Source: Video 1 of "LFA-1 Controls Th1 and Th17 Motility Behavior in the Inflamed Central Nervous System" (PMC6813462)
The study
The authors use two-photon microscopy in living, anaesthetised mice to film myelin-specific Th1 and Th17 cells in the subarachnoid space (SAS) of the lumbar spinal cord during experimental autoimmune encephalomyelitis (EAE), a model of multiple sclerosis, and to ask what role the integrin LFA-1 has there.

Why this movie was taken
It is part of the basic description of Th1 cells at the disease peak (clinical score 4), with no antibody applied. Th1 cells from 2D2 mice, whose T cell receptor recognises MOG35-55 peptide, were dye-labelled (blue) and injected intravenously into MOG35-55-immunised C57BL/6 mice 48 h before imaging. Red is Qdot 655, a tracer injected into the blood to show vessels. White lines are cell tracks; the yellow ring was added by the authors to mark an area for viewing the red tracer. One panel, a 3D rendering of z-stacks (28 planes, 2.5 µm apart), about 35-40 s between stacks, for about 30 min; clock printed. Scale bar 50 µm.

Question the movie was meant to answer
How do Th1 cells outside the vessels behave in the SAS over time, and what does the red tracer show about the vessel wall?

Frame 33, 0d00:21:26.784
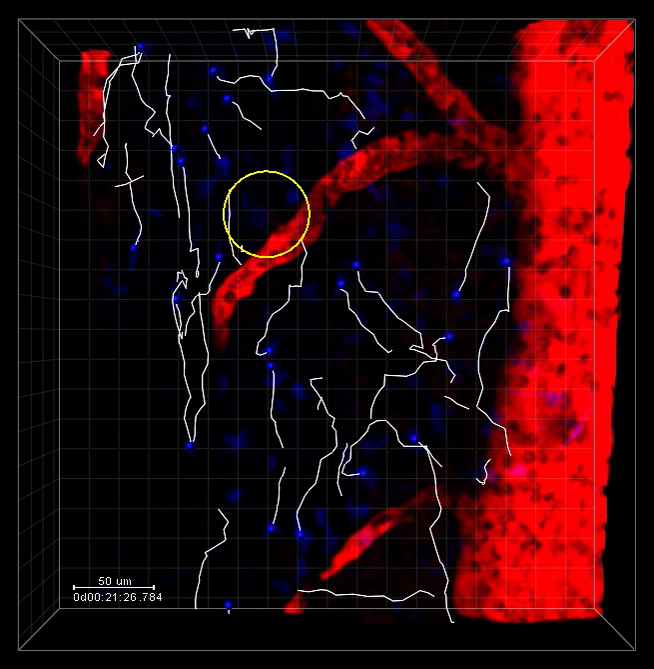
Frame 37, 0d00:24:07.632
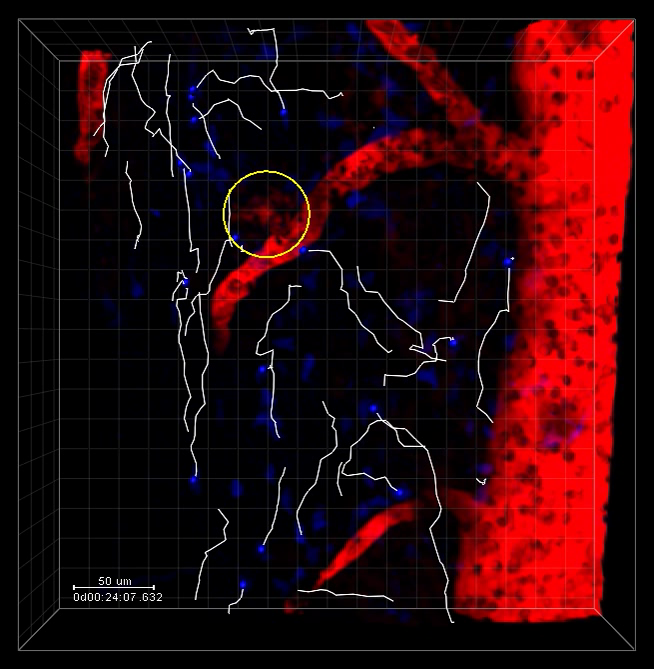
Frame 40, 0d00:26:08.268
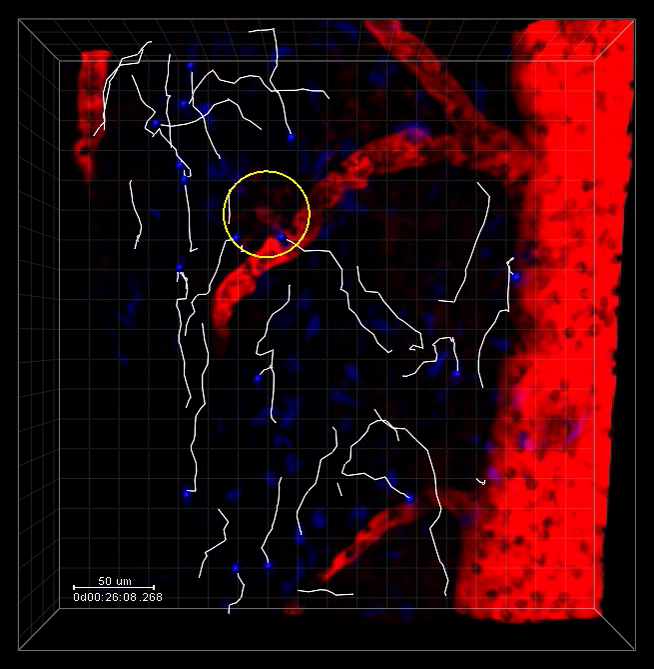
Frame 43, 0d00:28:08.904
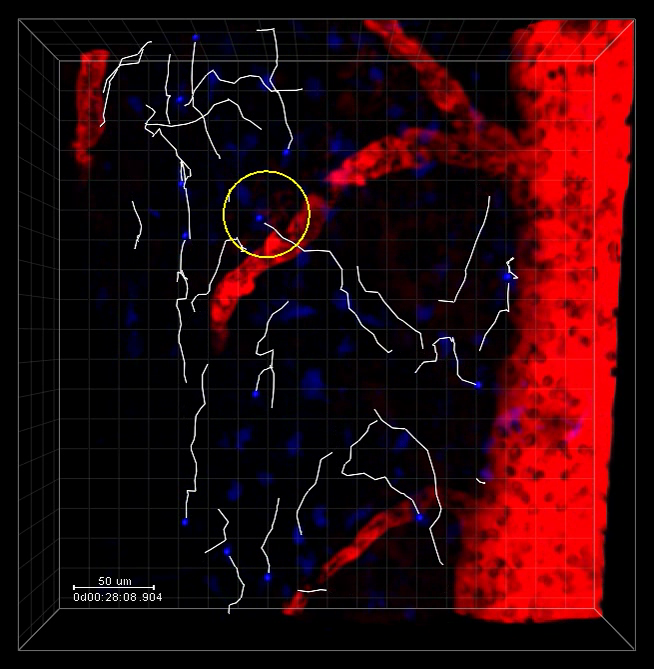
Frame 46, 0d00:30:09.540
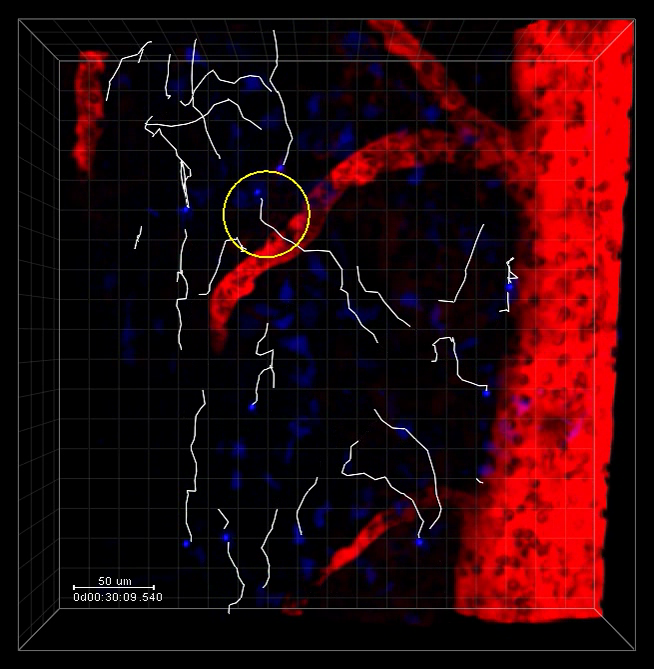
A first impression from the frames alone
Strong local Qdot leak that starts within one stack interval and then fades while the branch stays filled. Seen: extravascular tracer is essentially absent in the ring up to 22:47. A 25-30 µm cloud is present at 23:27, weakens in each stack, and is nearly gone by 28:49, although the neighbouring lumen still carries tracer. Inference: the endothelial opening was brief and narrowed or closed within minutes, so the barrier defect at disease peak may be a series of short local failures rather than a steadily porous wall. The authors marked the site. The decay, which implies resealing plus clearance of tracer into CSF or phagocytes, is the part worth measuring. Laser injury, a depth shift or photobleaching could contribute.

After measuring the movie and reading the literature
A brief puff of leak from spinal vessel
In a mouse with an MS-like disease, one small vessel on the spinal cord surface suddenly spilled blood tracer into the surrounding fluid space and the spill mostly faded over about five minutes, as leaks in other inflamed vessels are known to do; the film cannot show whether the vessel wall resealed.

The test that would decide resealing, a second tracer or total tracer over depth, cannot be run on this rendered movie, so closure is untested. What is seen is one event in one vessel.

A small pial branch at the peak of EAE keeps its blood tracer inside for 23 minutes, apart from a trace at frames 34-35. Within one 40-second interval, tracer outside it rises about elevenfold (2.8 to 31.7 display units) and then falls to about 6 by frame 44, still above its start of about 1. The branch stays filled, although its brightness dips from 160 to 133 at the event, within its usual range. Vessels do not jump in position, so a focus shift is unlikely.

The core is brightest at once and the outer zone two frames later, as in a burst spreading outward. Its texture, with cell-sized dark holes, stays largely in place for minutes (correlation 0.64-0.86, frames 36-42), without a pre-event control. I infer tracer held up between packed cells or matrix. The fade suggests a falling leak rate, because a constant supply from a filled lumen should have kept the cloud bright. Spread below the display floor could still account for much of the loss: red farther away rises by about one unit over a large area. Laser injury also remains open, and the cause of the opening is untested.

Movie 2 is the same recording as Movie 1 (46 of 46 frames match), so its ring is not a replicate. Among the other four recordings, one (Movie 6, after anti-LFA-1) clearly leaks: tracer steps up at frames 11 and 27 in the ring and fades only partly, staying about fourfold above baseline between steps. The automatic detector did not find those two steps. Movies 3 and 5 show none; Movie 4 has an ambiguous brief cloud with no vessel beside it. Weaker patches lie near the upper branch in Movie 1. Nearly complete fading is therefore 1 of 2 leaking sites, too few to call the barrier defect a series of short failures.

The authors ring and mention the leak but, in the passages and figures opened, do not measure it. Two-photon films of inflamed muscle venules already showed local, transient, repeating leaks (PMC5976979). What is left as new is only the setting: a spinal pial vessel in EAE.

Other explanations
1) Laser-induced injury, about 0.25, not excluded. For: dye-loaded cells, 750-800 nm excitation, onset after 23 min of imaging; in Movie 2 a tracked Th17 cell in the ring loses its marker at frames 36-37, leaving small green fragments. Against: no flash; other leaks occur; the paper reports leakage at disease peak. The round marker may be a drawn track spot, so its loss may be only a track end. 2) Depth shift revealing an existing cloud, 0.03: no position step at f35-36. 3) Bleaching as cause of fading, 0.07: lumen does not fade, but it is refreshed by flow whereas a static cloud is not. 4) Redistribution with total tracer constant, about 0.25: red 40-140 px away rises by about 1 unit over a much larger area after f36, part of it a slow rise that began earlier; dilute tracer under the display floor cannot be counted. 5) Phagocyte uptake, 0.1: no lasting bright cell bodies seen. 6) Bleeding: the dark holes could be red cells or SAS leukocytes; cannot tell.

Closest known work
PMC5976979 (opened by passages) is nearest: two-photon imaging of fMLP-inflamed cremaster venules, dextran leak that is local, transient and repeated at one vulnerable point (two events within 16 min). Same: sudden local leak, fading, recurrence. Left as new: only the setting, a pial vessel of the spinal SAS in EAE, with one measured event. PMC5387098 (opened by passages): says tracer leakage marks BBB breakdown in EAE spinal cord and blurs imaging; no event kinetics in the passages read. Not opened, abstract openings only: PMC11520187 (impaired spinal CSF flow and SAS fibrin in EAE), PMC4737874 (pores that stop leakage during diapedesis), PMC10151683 (Th17 trafficking in leptomeninges).

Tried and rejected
Movie 2 as replicate: rejected; its red fluctuations match Movie 1 at zero offset in 46 of 46 frames (r 0.57-0.70 v mean -0.01 for other pairs), with identical vessels. Movie 2 ring values in a check used a wrongly found ring; a check replaces them. Drift of 0.0 px in a check was dominated by the drawn grid; replaced by a check. Vessel swelling before rupture: ring-site width 20-26 px with no jump at the event. T-cell pile-up as trigger: blue in the ring was low at the event (20-60 px) and higher before and after; one tracked Th1 cell crosses into the fading cloud in frames 37-44, a single case. Puff detector: ranks the known event first (frame 36) in both renderings, but gives 13 hits in Movie 1 and 10 in Movie 2, not all leaks. Hits at frames 19 and 22 recur in both renderings; the frame 39 hit (336,144) is absent from the Movie 2 list though red is visible there by eye. In Movie 6 it reports frames 14 and 23 at other tiles and misses both steps seen in the ring measurement, whose ring centre was placed by eye; so recurrence there rests on that measurement and on viewing. Movie 4 frame 6: sudden blurred red cloud at field edge with no visible vessel beside it, nearly gone next frame; not counted, and it shows that brief red clouds can come from something other than a seen vessel opening. Scale bar was not measurable by script.

